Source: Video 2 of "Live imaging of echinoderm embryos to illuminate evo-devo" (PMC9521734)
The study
A methods paper. The authors adapt ways of labelling, mounting and filming live early embryos of several echinoderms (the sea urchin Lytechinus pictus and the sea stars Patiria miniata and Patiriella regularis), so that cell shape and cell contacts can be compared between species.

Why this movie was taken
It is the example of labelling with a vital dye added to the sea water, with no mRNA injection. It shows an L. pictus embryo in vegetal view, filmed from the one-cell stage. Grey is FM4-64, a plasma membrane dye (0.5 µg/ml in filtered sea water). Zygotes were mounted in a sealed glass-bottom dish chamber and imaged on an inverted confocal microscope. The text does not say whether frames are single planes or projections. Single panel; the printed clock (h:mm:ss) runs from 0:00:00 to 3:03:00 over 62 frames, about 3 min apart. Scale bar 20 µm.

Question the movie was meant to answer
How well does this dye show the cells of a live early embryo, and does the staining change over time?

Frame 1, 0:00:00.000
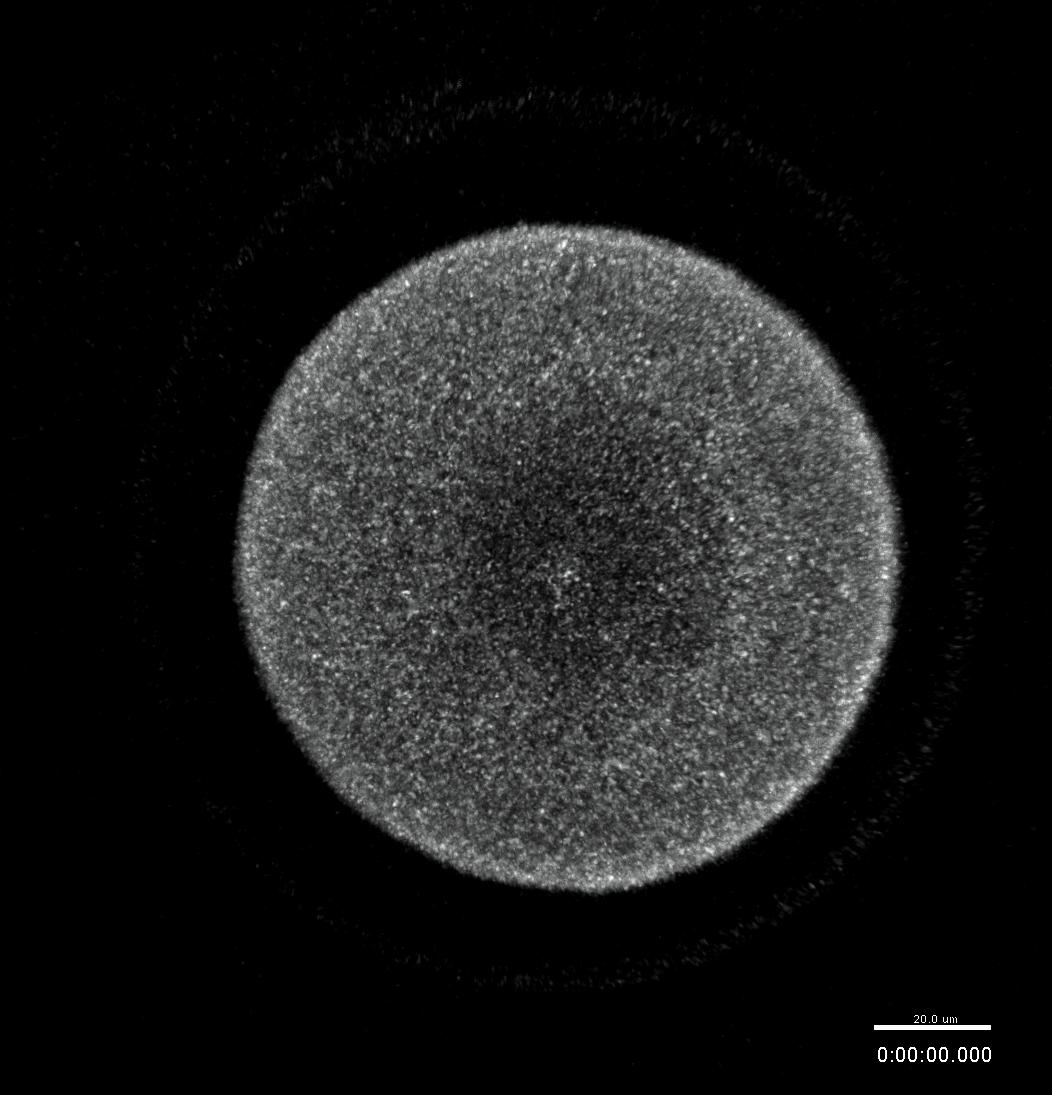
This is a single large cell, a fertilized *Lytechinus pictus* egg about 113 µm across, that will divide repeatedly without growing. In sea urchins, the mitotic apparatus tells the cortex where to assemble an actomyosin ring, and new membrane must be added as each furrow cuts inward. The first two cleavages normally run along the animal-vegetal axis and the third crosses it; at the fourth, the vegetal cells divide unequally to make micromeres, which this vegetal view should reveal. FM4-64 fluoresces when it inserts into the outer leaflet of the plasma membrane, and cells can carry it inside by endocytosis. The film therefore tests whether it outlines cells and whether that labelling lasts.

The zygote is round and has no furrow, so it has not begun first cleavage. Fertilization has already triggered cortical granule release: a faint, speckled fertilization envelope stands roughly 15 µm off the surface. FM4-64 marks the cell's edge only modestly and also appears as fine puncta across its face. These may be endocytic vesicles, or microvilli and surface membrane seen face-on; without knowing the optical plane, I can't separate them. The dimmer centre could be organelle-poor cytoplasm around the nucleus or spindle, or simply weaker signal from depth.

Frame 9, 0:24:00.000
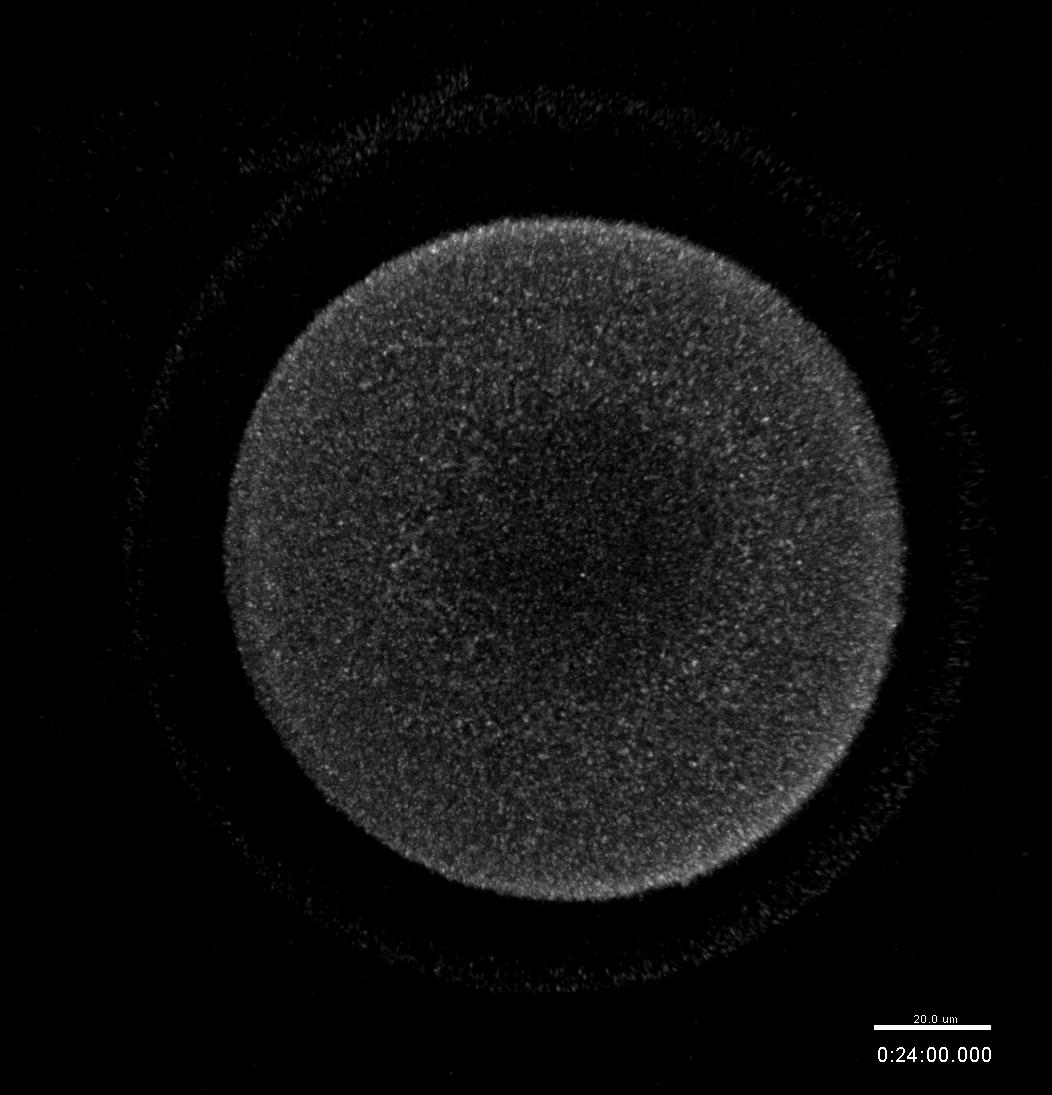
The zygote remains in its first cell cycle: it has stayed round, with no furrow, for 24 minutes, so cytokinesis has not begun. In sea urchins this is when DNA replicates and the mitotic apparatus assembles before the cortex is told where to constrict, but FM4-64 reports neither chromosomes nor microtubules, so I can't place the stage. The cell's outline is about 2% wider, mostly at the end; slight flattening or a focus shift is likelier than growth.

FM4-64 fades unevenly. The speckled face loses nearly half its signal, fastest in the first nine minutes, while the cell's rim loses only about 15% and the fertilization envelope roughly doubles. A general loss of illumination or detection is therefore unlikely, and bleaching alone should have dimmed rim and face alike. Loss or turnover of a pool of dye near the surface, or a slight change in the depth being imaged, would fit better, and the envelope probably binds more dye from the water. The persistent dim centre still doesn't distinguish a clear cytoplasmic zone from signal lost with depth.

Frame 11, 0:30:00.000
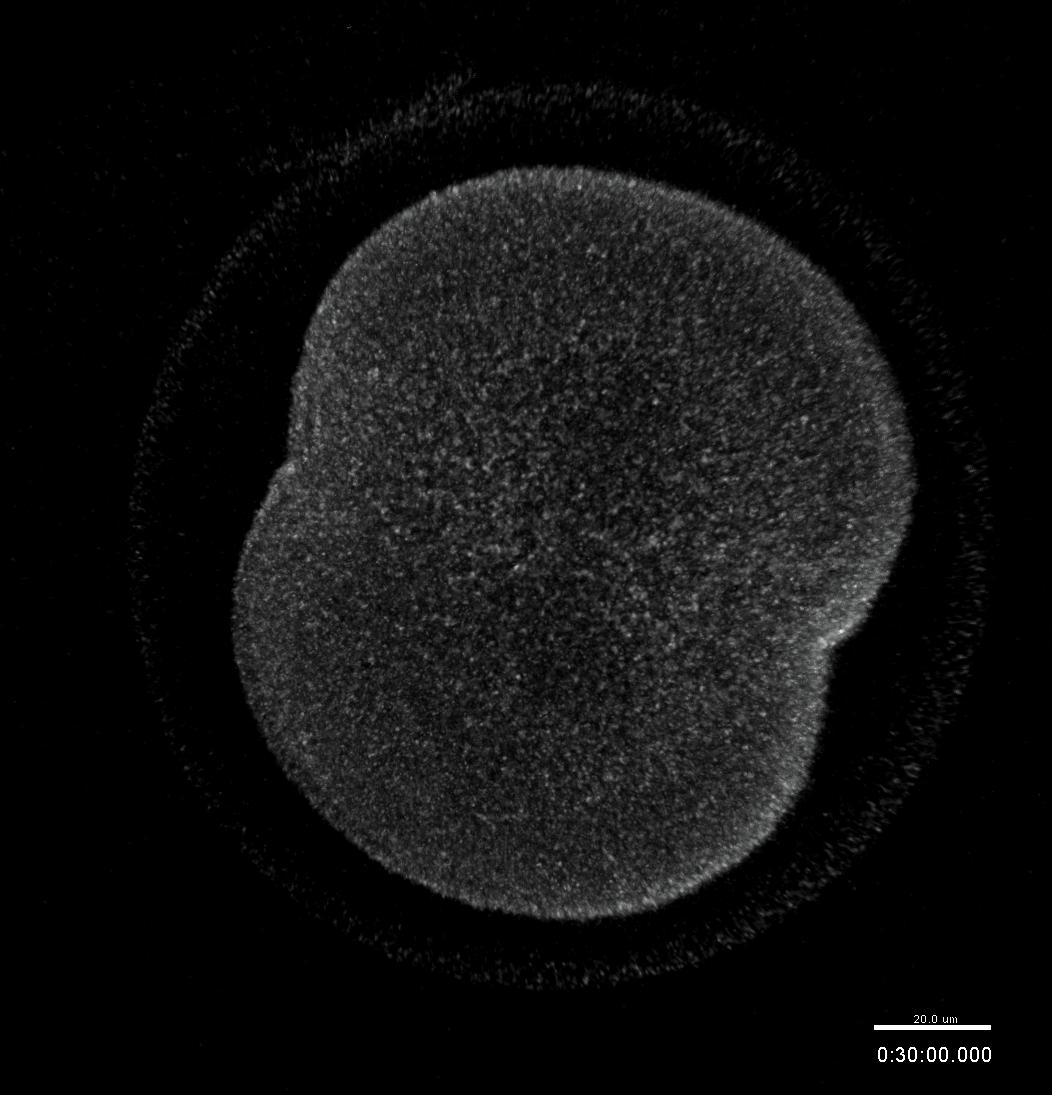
The zygote has begun first cleavage, and quickly. It is still essentially round at 27 minutes, but by 30 it has opposed furrows and is lengthening across the division plane. The waist has narrowed from about 116 to 97 µm, so each side moved inward roughly 9 µm in three minutes or less. Furrows on both flanks fit an equatorial actomyosin ring, and the two lobes are nearly equal, as expected for first cleavage. Since sea urchin furrows form around late anaphase, the unseen chromosomes have probably already separated.

The single dim centre has become two dim patches, one per lobe, with a brighter speckled band between them. Because the pattern follows division, fixed uneven illumination cannot explain it. Separating asters and nuclei that exclude vesicles could, but so could signal lost with depth in each lobe. No continuous FM4-64 line crosses between the furrows, so the lobes are probably still joined. The envelope keeps its shape while the lengthening cell pushes into the surrounding space.

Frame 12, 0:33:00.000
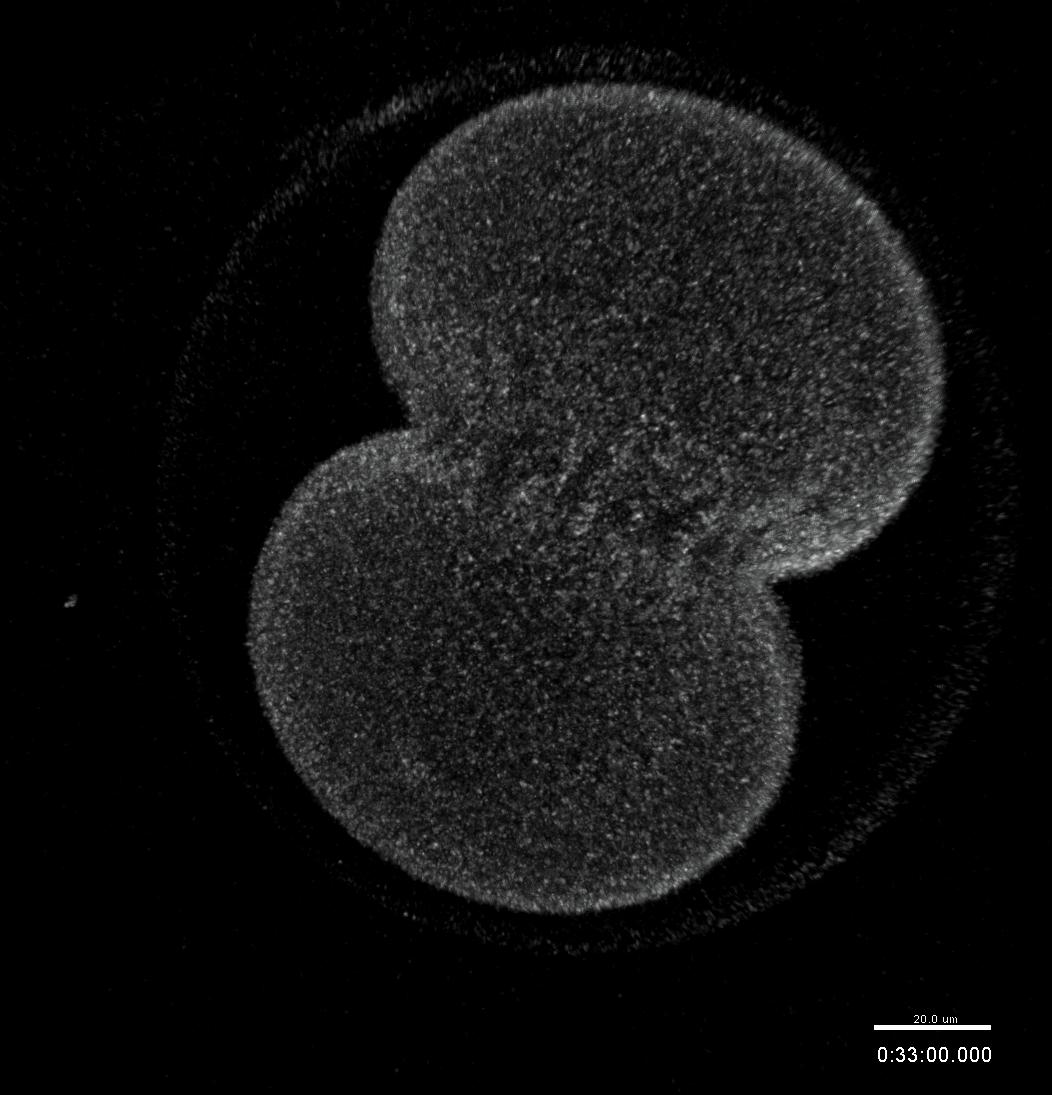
The zygote is deep in cytokinesis: the contractile ring has kept closing, cutting the waist from about 96 to 68 µm. Each side moved inward about 14 µm, nearly 5 µm per minute. The cell has stretched from roughly 127 to 141 µm across the division plane, as expected if constriction pushes cytoplasm into the two rounding, nearly equal daughters. They now almost span the fertilization envelope, which has shifted with the embryo but kept its size.

Brighter FM4-64 puncta and dark streaks fill the remaining bridge, but no continuous membrane crosses it, so the daughters probably still share cytoplasm. The streaks could be surface wrinkles drawn in by the ring or vesicles arranged around midzone microtubules. Signal is also stronger on one daughter's shoulder beside the furrow; membrane gathering there is possible, but so is a tilted surface. The dim patches in the lobes are less distinct, making them weak evidence for asters or nuclei.

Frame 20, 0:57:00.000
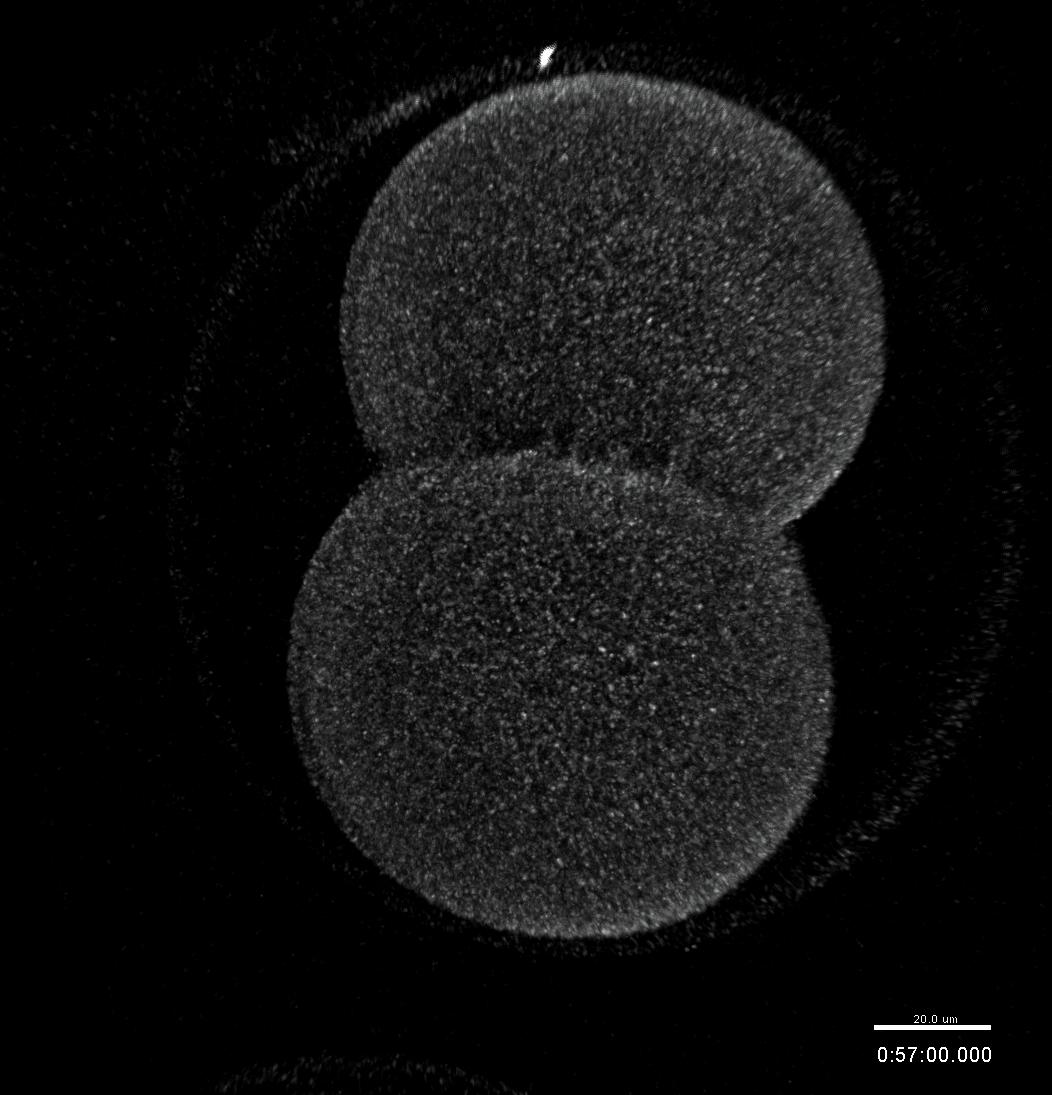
The two-cell stage is reached: a boundary now spans the embryo between two nearly equal daughters, each about 93 µm wide. Constriction slows sharply after the earlier rapid phase, and the visible waist reaches its narrowest, about 61 µm, at 36 minutes. It then widens to about 75–79 µm by 45 minutes, probably as the daughters press together and spread their contact, and narrows again to about 70 µm by 54–57 minutes. The waist therefore now measures contact width, not the contractile ring's opening, and a last cytoplasmic bridge could remain unseen.

At 36 minutes the furrow streaks sharpen into ridges perpendicular to the division plane, then fade over the next 18 minutes. That favours cortex puckered by the ring over midzone vesicles, and suggests we are seeing surface, at least in part. By 57 minutes short projections line the boundary; these may be membrane folds or contacts.

FM4-64 labels the boundary only weakly. The daughters' signal, steady from about 42 minutes, dims by roughly a tenth at 57 minutes as both look rounder and their contact is shorter. Together these suggest mitotic rounding before second cleavage, though a focus shift could contribute.

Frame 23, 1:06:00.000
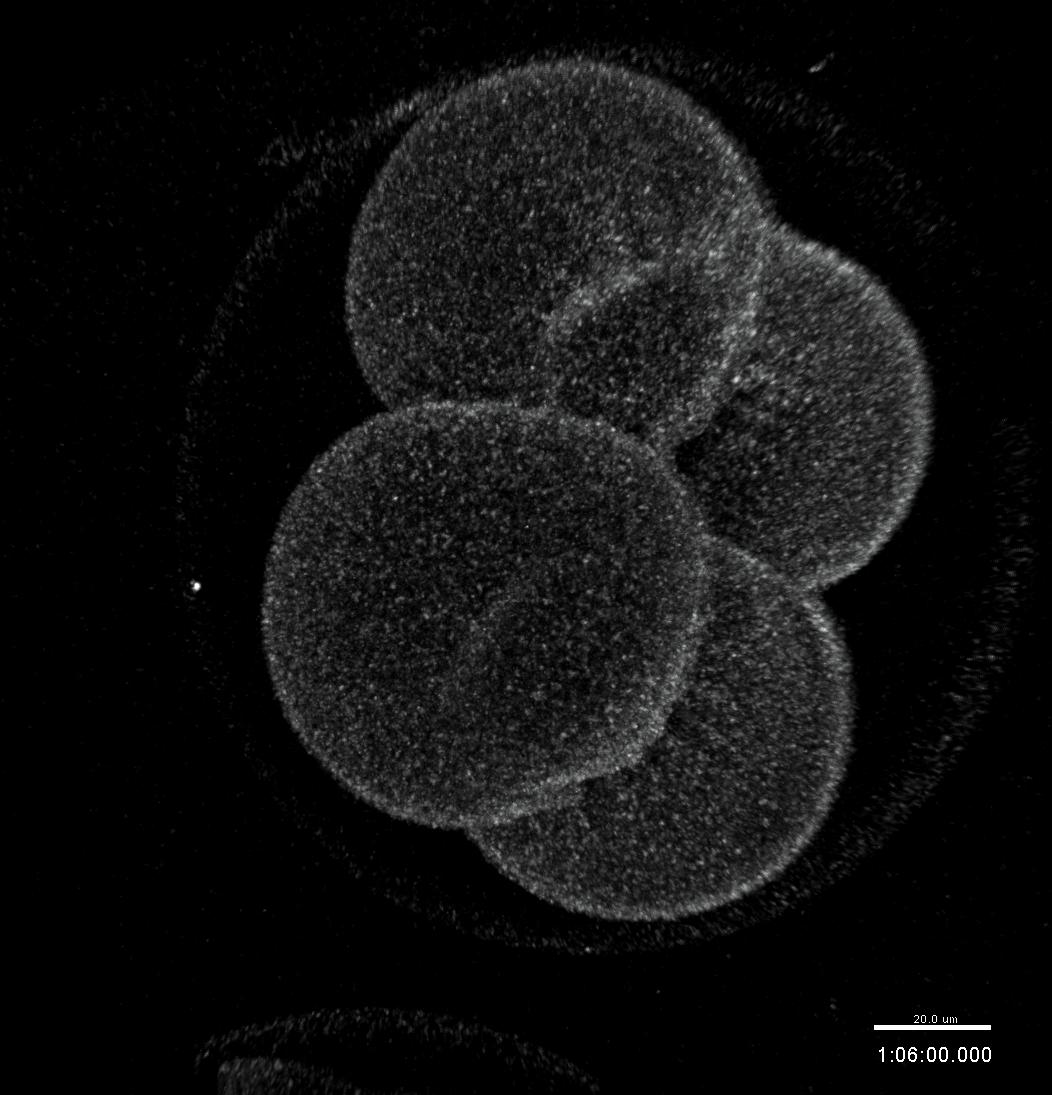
The embryo completes most or all of second cleavage, with both blastomeres dividing nearly together. Neither shows a furrow at 60 minutes, but by 63 there are four similar outlines, so the two cells' mitotic clocks are still in step, about 33 minutes after the first furrow. The nearer daughters are about 70–75 µm across, close to the 74 µm expected if a 93 µm cell halves without growth. Furrowing so soon supports mitotic rounding as the reason for the earlier shape change.

Faint arcs inside the nearer cells are probably the far sisters' hidden edges, which suggests these images combine several depths. The sisters overlap, so division was oblique to the view, probably because the embryo is tilted. By 66 minutes one far cell has slid roughly 14 µm toward the other pair; rounding and changing adhesion could explain this, as could rotation.

FM4-64 outlines cells more clearly than at 57 minutes, arguing against steady bleaching. A cluster of bright puncta beside one new furrow fades; it may be puckered membrane or vesicles.

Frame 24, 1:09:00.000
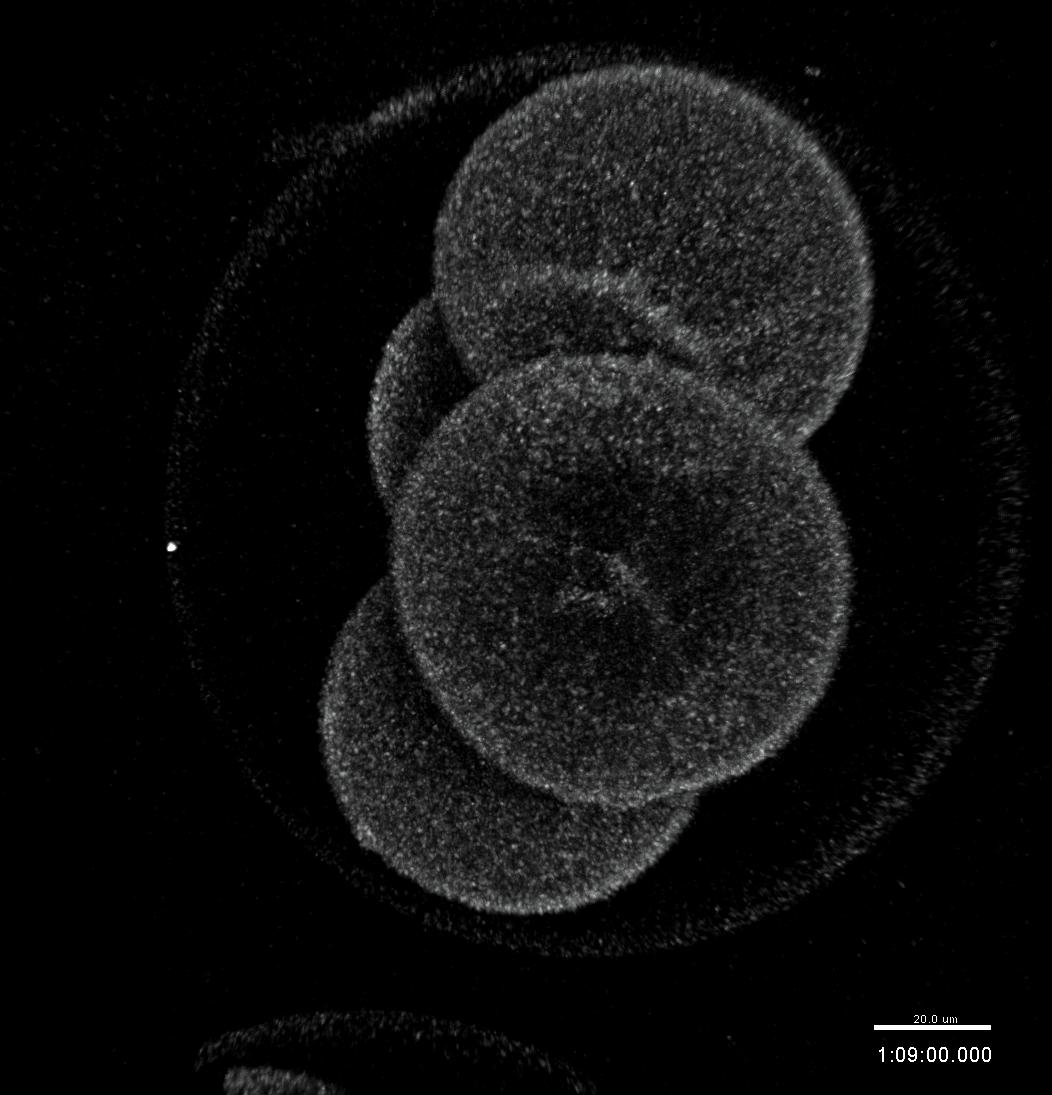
The four-cell embryo has probably rolled inside its fertilization envelope, with no new furrow. The two nearer blastomeres moved about 17 and 24 µm one way, while the far cells, which protruded on that side, now emerge on the other. Opposite shifts at different depths fit a turning group better than cells crawling past one another, although three-minute gaps leave cell identities inferred. The envelope stays almost in place, as does the neighbouring embryo, so stage drift cannot explain it. The far cell's earlier slide may therefore have been the start of this turn.

The embryo is probably free to tip in the fluid-filled space as rounding after cytokinesis changes its balance and contacts. The near cells remain about 75–78 µm across, so their volumes look stable.

FM4-64 still outlines the cells, but its central bright flecks could be hidden contacts or folded membrane. Because the embryo turns, the view may not stay vegetal.

